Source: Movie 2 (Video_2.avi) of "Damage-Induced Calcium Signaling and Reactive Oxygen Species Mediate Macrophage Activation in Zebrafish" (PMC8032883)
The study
The authors cut the caudal fin fold of anaesthetised 3-day-old zebrafish larvae with a scalpel and test what calcium signalling and reactive oxygen species do in macrophage recruitment and activation at the wound.

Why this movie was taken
It compares calcium in fin fold epithelial cells after injury, with and without a drug. Larvae carry the calcium sensor GCaMP6s (green, brighter when cytosolic calcium rises) from an injected plasmid, so only scattered cells express it. Top: DMSO (control). Bottom: 1 µM thapsigargin, an inhibitor of the SERCA pumps that move calcium from the cytosol into the endoplasmic reticulum. Both treatments were given for 6 h before the cut. Arrowheads mark cells chosen for measurement; thin outlines surround cells. The wound edge is not labelled. Frames are spinning-disk maximum projections (45 µm stacks, 3 µm steps), stated as every 20 s. The printed clock runs from 5.0 to 13.7 min, apparently after amputation. Scale bars 50 µm.

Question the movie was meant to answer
How does calcium in individual fin fold cells behave over time after the cut, and does it differ between DMSO and thapsigargin?

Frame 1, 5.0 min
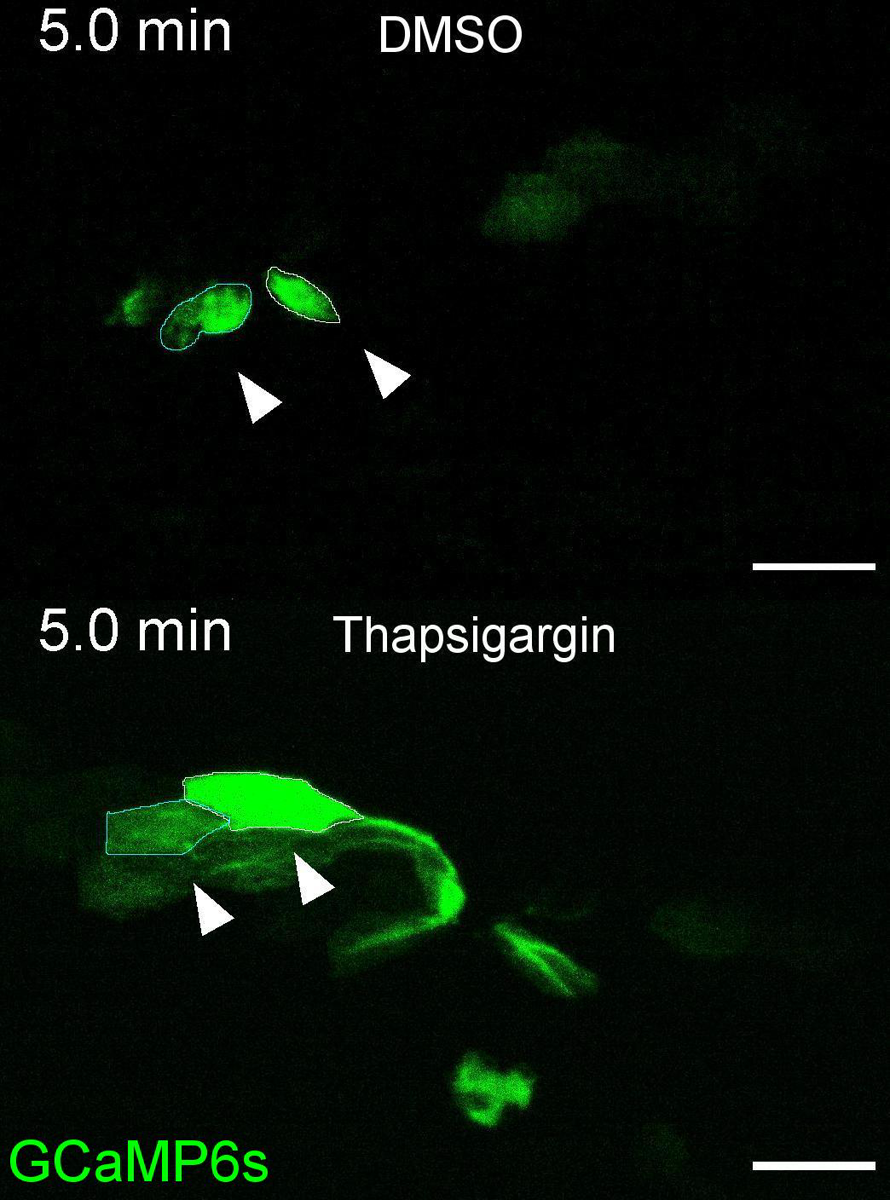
The larval fin fold is a thin sheet of skin, two epithelial layers on each face around a sparse mesenchymal core. In resting epithelial cells, plasma membrane pumps and SERCA keep cytosolic calcium low, with SERCA loading the ER store. In other wounded epithelia, calcium enters through torn membranes and damage signals such as ATP trigger IP3-driven release from the ER, and repeated pulses need SERCA to refill that store. Six hours of thapsigargin has probably let the stores leak down, which should weaken release and refilling, though it may also raise resting calcium or open store-operated entry. The movie tests which pattern individual cells show.

At 5 min the earliest response to the cut has already passed unseen. Both marked DMSO cells have clear GCaMP6s signal, while the expressing cells farther off are dim. Under thapsigargin, one marked cell is so bright that its signal is saturated, hiding any further rise, while its marked neighbour is dim, so these touching cells do not report one shared level. Bright, narrow, curved profiles beside them may be stretched or folded epithelium. Because plasmid dose varies between cells, brightness here mixes expression with calcium; only each cell's change over time can separate them.

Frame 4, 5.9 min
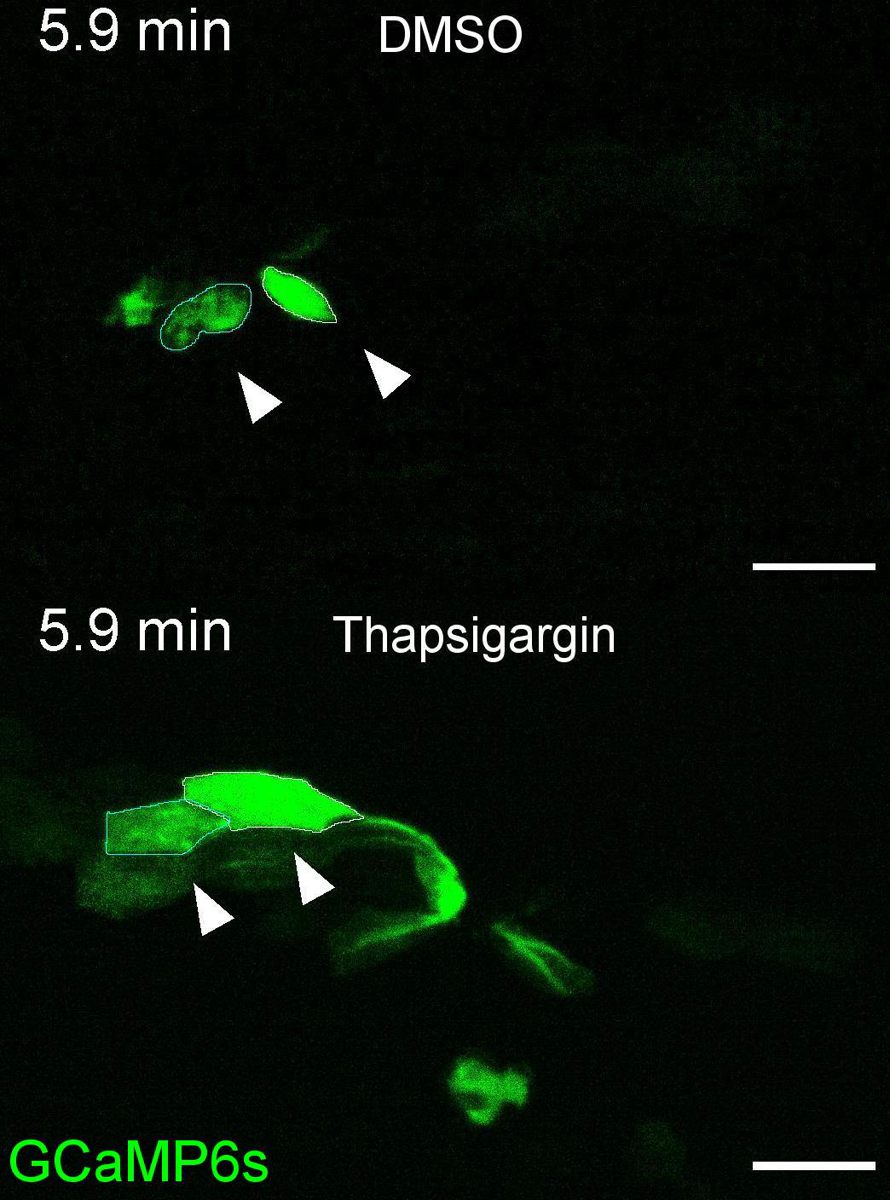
In DMSO, the two marked cells now run their calcium independently. The spindle-shaped cell dims by 5.3 min, holds there, then brightens to near saturation within a single frame step of about 20 s, while its marked neighbour fades over the minute. The unmarked cell on the neighbour's far side doubles its signal by 5.9 min, so rises flank a cell that is falling. GCaMP6s expression cannot change that fast, and a shared focus shift would not easily push adjacent cells in opposite directions, so these are most likely new calcium rises beside a cell clearing an earlier one. The timing, minutes after the cut, fits IP3-driven release from a refilled store, though calcium entry could look the same. The distant expressing cells also lose signal, with a brief partial rebound in one, so they were probably coming down from elevated calcium at 5 min.

Under thapsigargin, the dim marked cell climbs gradually, by about 40% at 5.9 min, so blocking SERCA has not silenced it; store-operated entry is one possible source. The unmarked cell beside it also climbs, while the faint cell nearer the curved profiles loses signal. The brightest cell is still largely saturated, but the saturated area is shrinking, so its signal is probably already falling.

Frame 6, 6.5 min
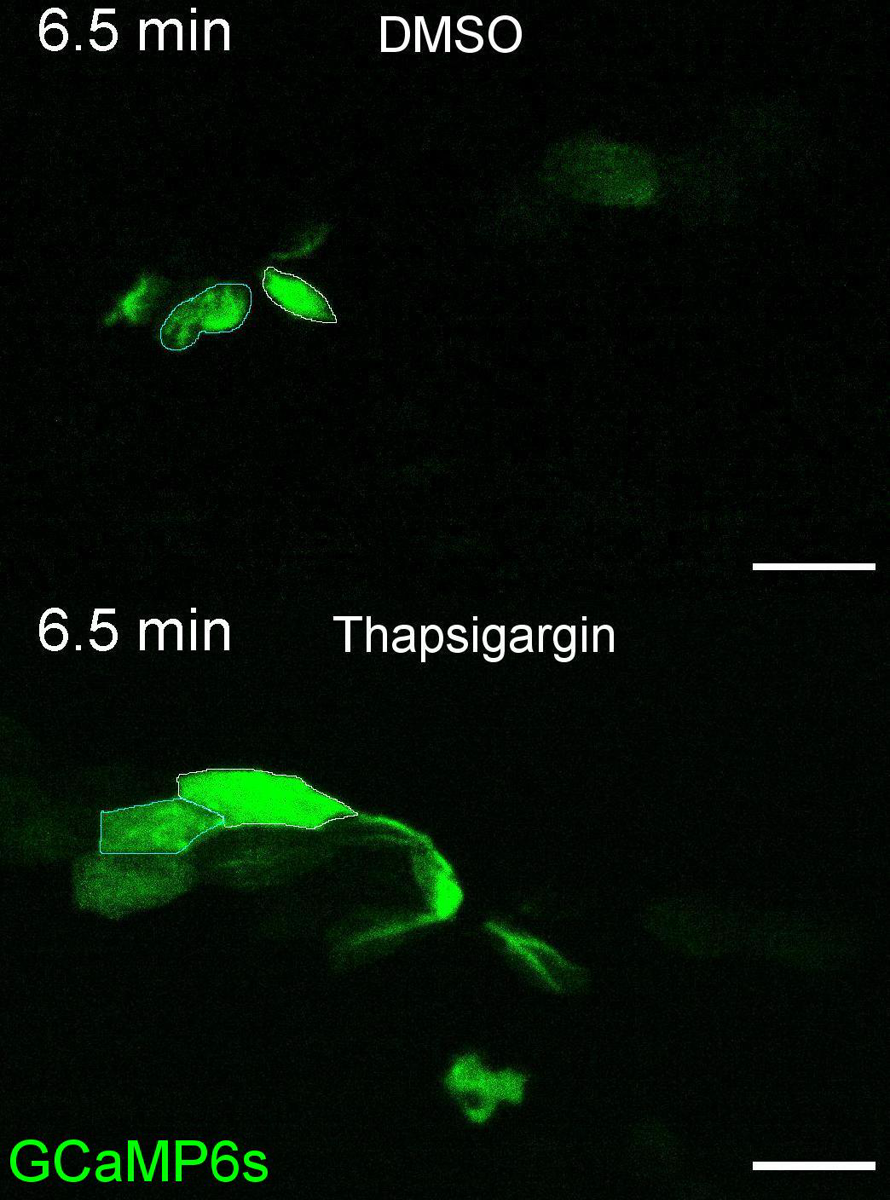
In DMSO, the spindle-shaped cell has begun to clear its calcium: GCaMP6s stays near its peak at 6.2 min, then dims, most at the cell's ends, by 6.5 min. The sensor itself decays within seconds, so the tens-of-seconds decline probably reflects the balance of continuing calcium supply against removal by SERCA and plasma membrane pumps. Its marked neighbour partly recovers signal. More than 100 µm away, an expressing cell that was almost dark at 5.9 min brightens in two steps, showing that calcium can rise again there after the earlier fall. These offset rises argue against one synchronous tissue response, but with so few cells expressing the sensor, a travelling wave cannot be traced or excluded.

Under thapsigargin, the dimmer marked cell holds its raised signal, and the unmarked cell beside it brightens modestly. The brightest cell stays close to saturation. Calcium here looks more sustained than pulsed so far, consistent with impaired clearance or continued entry, but the interval is too short to decide.

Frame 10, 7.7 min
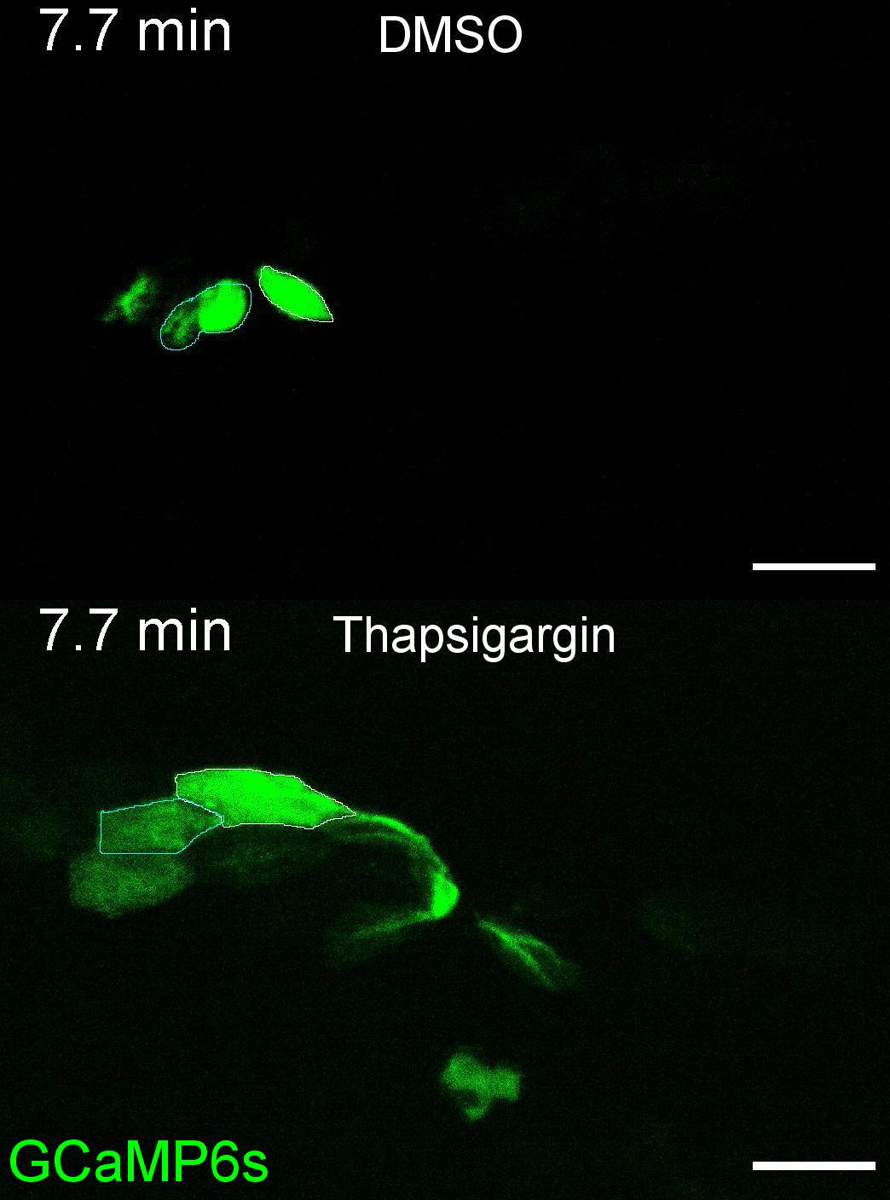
In DMSO, the spindle-shaped cell fires a second calcium pulse: GCaMP6s falls to a trough at 7.1 to 7.4 min, then reaches saturation by 7.7 min, about 1.8 min after its first rise. Such a fall and return suggests repeated release from a store that SERCA can refill, though pulsed calcium entry is not excluded. The unmarked cell on the far side of its marked neighbour peaks first, near 6.8 to 7.1 min, then that neighbour's lobe facing the spindle cell jumps at 7.4, then the spindle cell. This order could reflect a signal passed by ATP or gap junctions, but three cells cannot establish a wave. Within the neighbour's outline, the other lobe rises only gradually and falls back at 7.7 while the bright lobe stays high; the outline may therefore enclose two cells. The distant cell is nearly dark again by 7.4.

Under thapsigargin, no cell fires abruptly. The dimmer marked cell comes down about a quarter, to where it stood at 5 min, so its change so far is one slow rise and fall. The brightest cell dims slowly and shows internal texture. The unmarked cell beside them climbs through 7.4 min to nearly twice its 5-min signal, so bleaching alone does not set these courses; calcium entry without SERCA uptake could.

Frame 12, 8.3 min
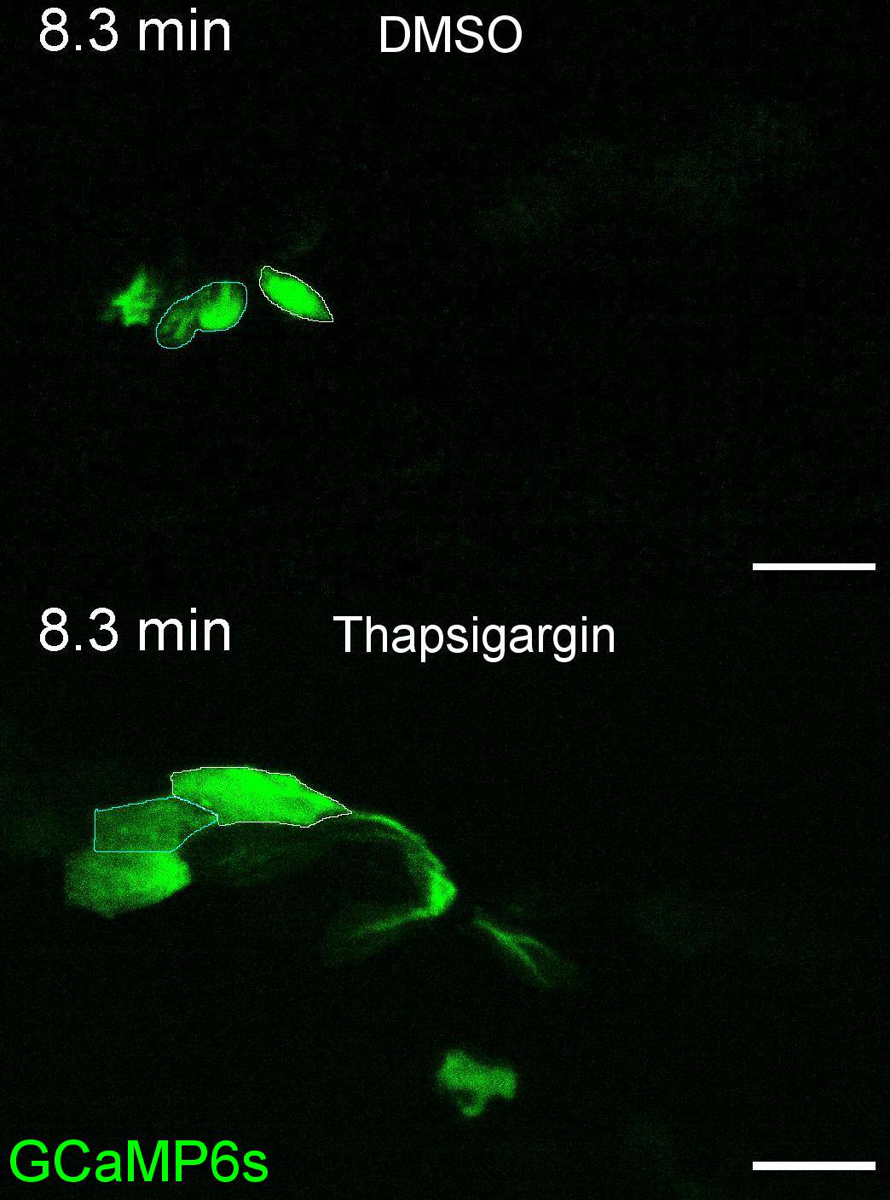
Thapsigargin has not abolished abrupt calcium rises. The unmarked cell beside the dimmer marked cell, whose signal had been climbing slowly, flares by 8.3 min at its end nearer the curved epithelial profiles, where GCaMP6s roughly doubles. The opposite end barely changes, leaving a gradient along the cell. Both ends were about equally bright at 8.0 min, so a thicker end does not explain this; calcium most likely entered or was released locally and had not yet spread. Entry across the plasma membrane, residual ER calcium or a thapsigargin-insensitive store could supply it. Its marked neighbour does not rise, so the signal is not shared across their contact, and a focus shift is unlikely. The brightest marked cell keeps dimming slowly.

In DMSO, the spindle-shaped cell holds its second peak through 8.0 min and has only begun to dim by 8.3. The neighbour's bright lobe loses about a third of its signal in that one step, while the unmarked cell beyond it brightens again by more than half, so it too repeats, out of phase. Such repetition fits working SERCA refilling, without proving it.

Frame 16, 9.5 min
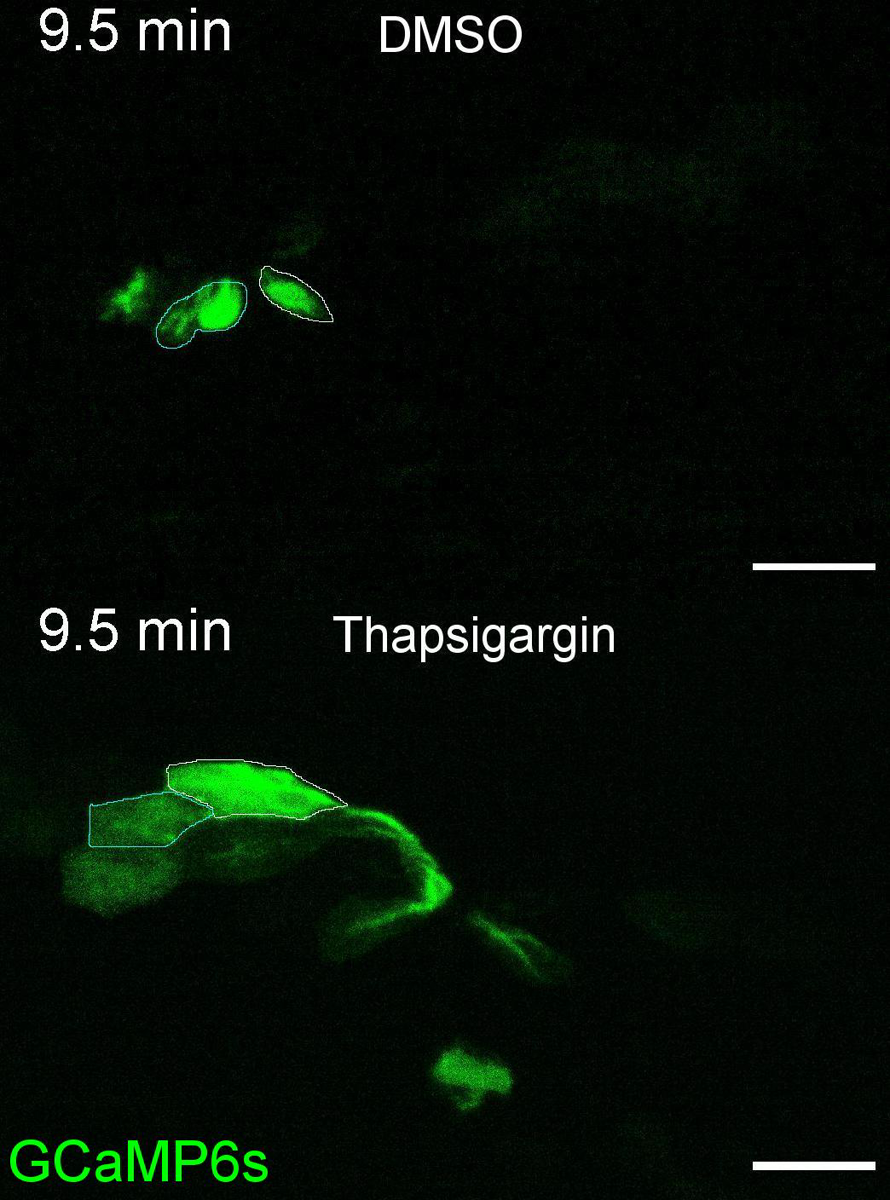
Under thapsigargin, calcium in the flaring cell spreads and then clears. By 8.6 min its bright end has lost most of the rise while the opposite end has gained about a fifth, as if local calcium diffused along the cell. It is back to its pre-flare level by 8.9 and about 30% below it by 9.5. Calcium can therefore fall with SERCA inhibited, probably through plasma membrane pumps or Na+/Ca2+ exchange, perhaps with mitochondrial uptake. The faint cell between this one and the curved profiles then fires more weakly: its end next to the profiles brightens at 8.9 min, the signal fills the cell by 9.2 and partly fades by 9.5. It starts at the end away from the flaring cell, which argues against simple relay across their contact. The marked cells show no clear pulse.

In DMSO, the spindle-shaped cell falls to a low by 8.9 to 9.2 min, then recovers partly at 9.5. The neighbour's bright lobe rises again at 8.6 min while the spindle cell falls, dipping modestly at 9.2. In that frame a faint cell beside the spindle cell and the distant cell both brighten weakly. These mostly unmatched courses suggest each cell largely sets its own cycle of release and recovery, though rhythmic entry remains possible.

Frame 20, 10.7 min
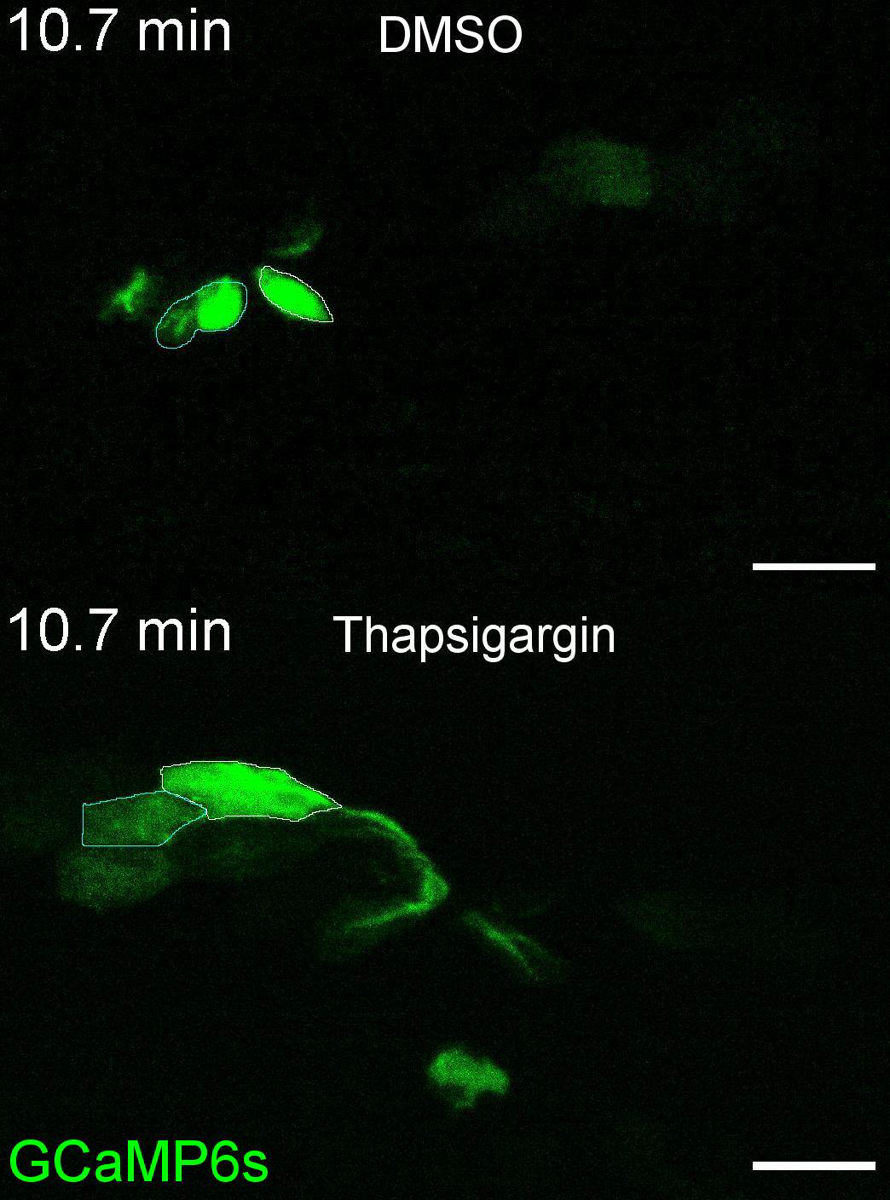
In DMSO, the spindle-shaped cell completes its third calcium rise in two phases: the partial rise holds through 9.8 min, then GCaMP6s jumps to saturation by 10.1 min and stays near there. A slow foot followed by an abrupt jump fits release that feeds on itself once cytosolic calcium sensitises IP3 receptors, though an opening entry channel could look similar. The jump came about 2.4 min after the second, against 1.8 min between the first two, so the cell does not keep a fixed period.

A faint cell just beside it and the cell about 140 µm away both brighten at 10.4 min, the distant one rising further by 10.7. These two also rose together near 6.5 and 9.2 min, so they may share a trigger such as ATP, but the starts are not separated in time and unlabelled cells hide any path. The marked neighbour's lobe stays high without pulsing.

Under thapsigargin, the unmarked cell that flared does not repeat and fades to its 5-min level. Both marked cells are nearly flat, with nothing like the DMSO jump, although saturation still hides part of the brightest one.

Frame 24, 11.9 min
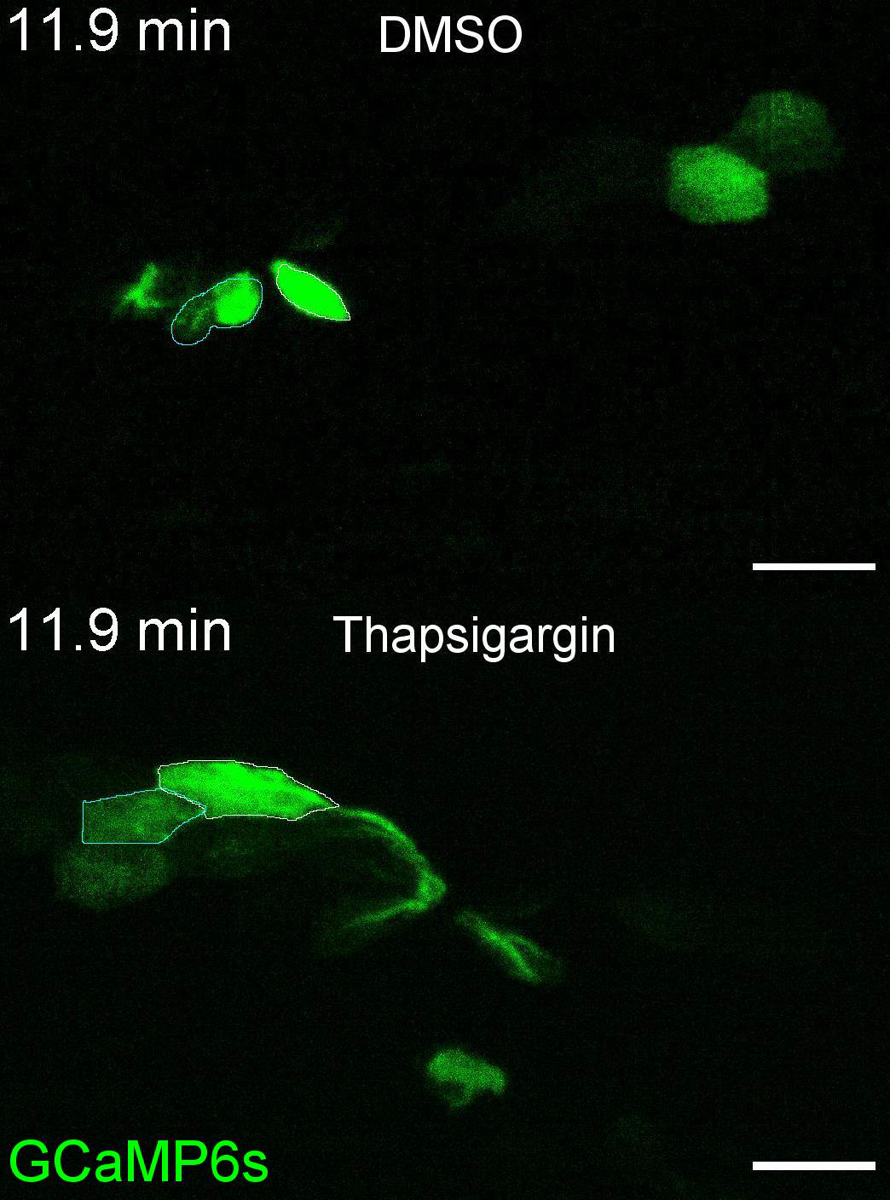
In DMSO, calcium rises abruptly in two adjoining cells roughly 175 to 210 µm from the spindle-shaped cell. The farther one brightens at 11.6 min; its neighbour, on the side facing the spindle cell, follows at 11.9 as the first fades to half. This offset could reflect local relay through gap junctions or ATP, though two independent pulses would look the same. The distant cell that rose by 10.7 min dims meanwhile, and of this pair the farther cell fires first, so a signal spreading steadily outward from the spindle cell does not fit. The larva shifts by about 7 µm at 11.3 min, just before, so a mechanical trigger is also possible.

The spindle-shaped cell stays near saturation throughout. Its calcium supply now probably keeps pace with clearance, holding a plateau. The faint cell beside it peaks again at 11.3, though movement during that stack makes its height uncertain. The marked neighbour's lobe dips at 11.6 before partly recovering, as the unmarked cell beyond it pulses.

Under thapsigargin, the brightest marked cell is flat and the dimmer one drifts up by about a fifth by 11.6, then eases. One narrow profile brightens by about 70% at 11.9, which could be calcium or a focus shift.

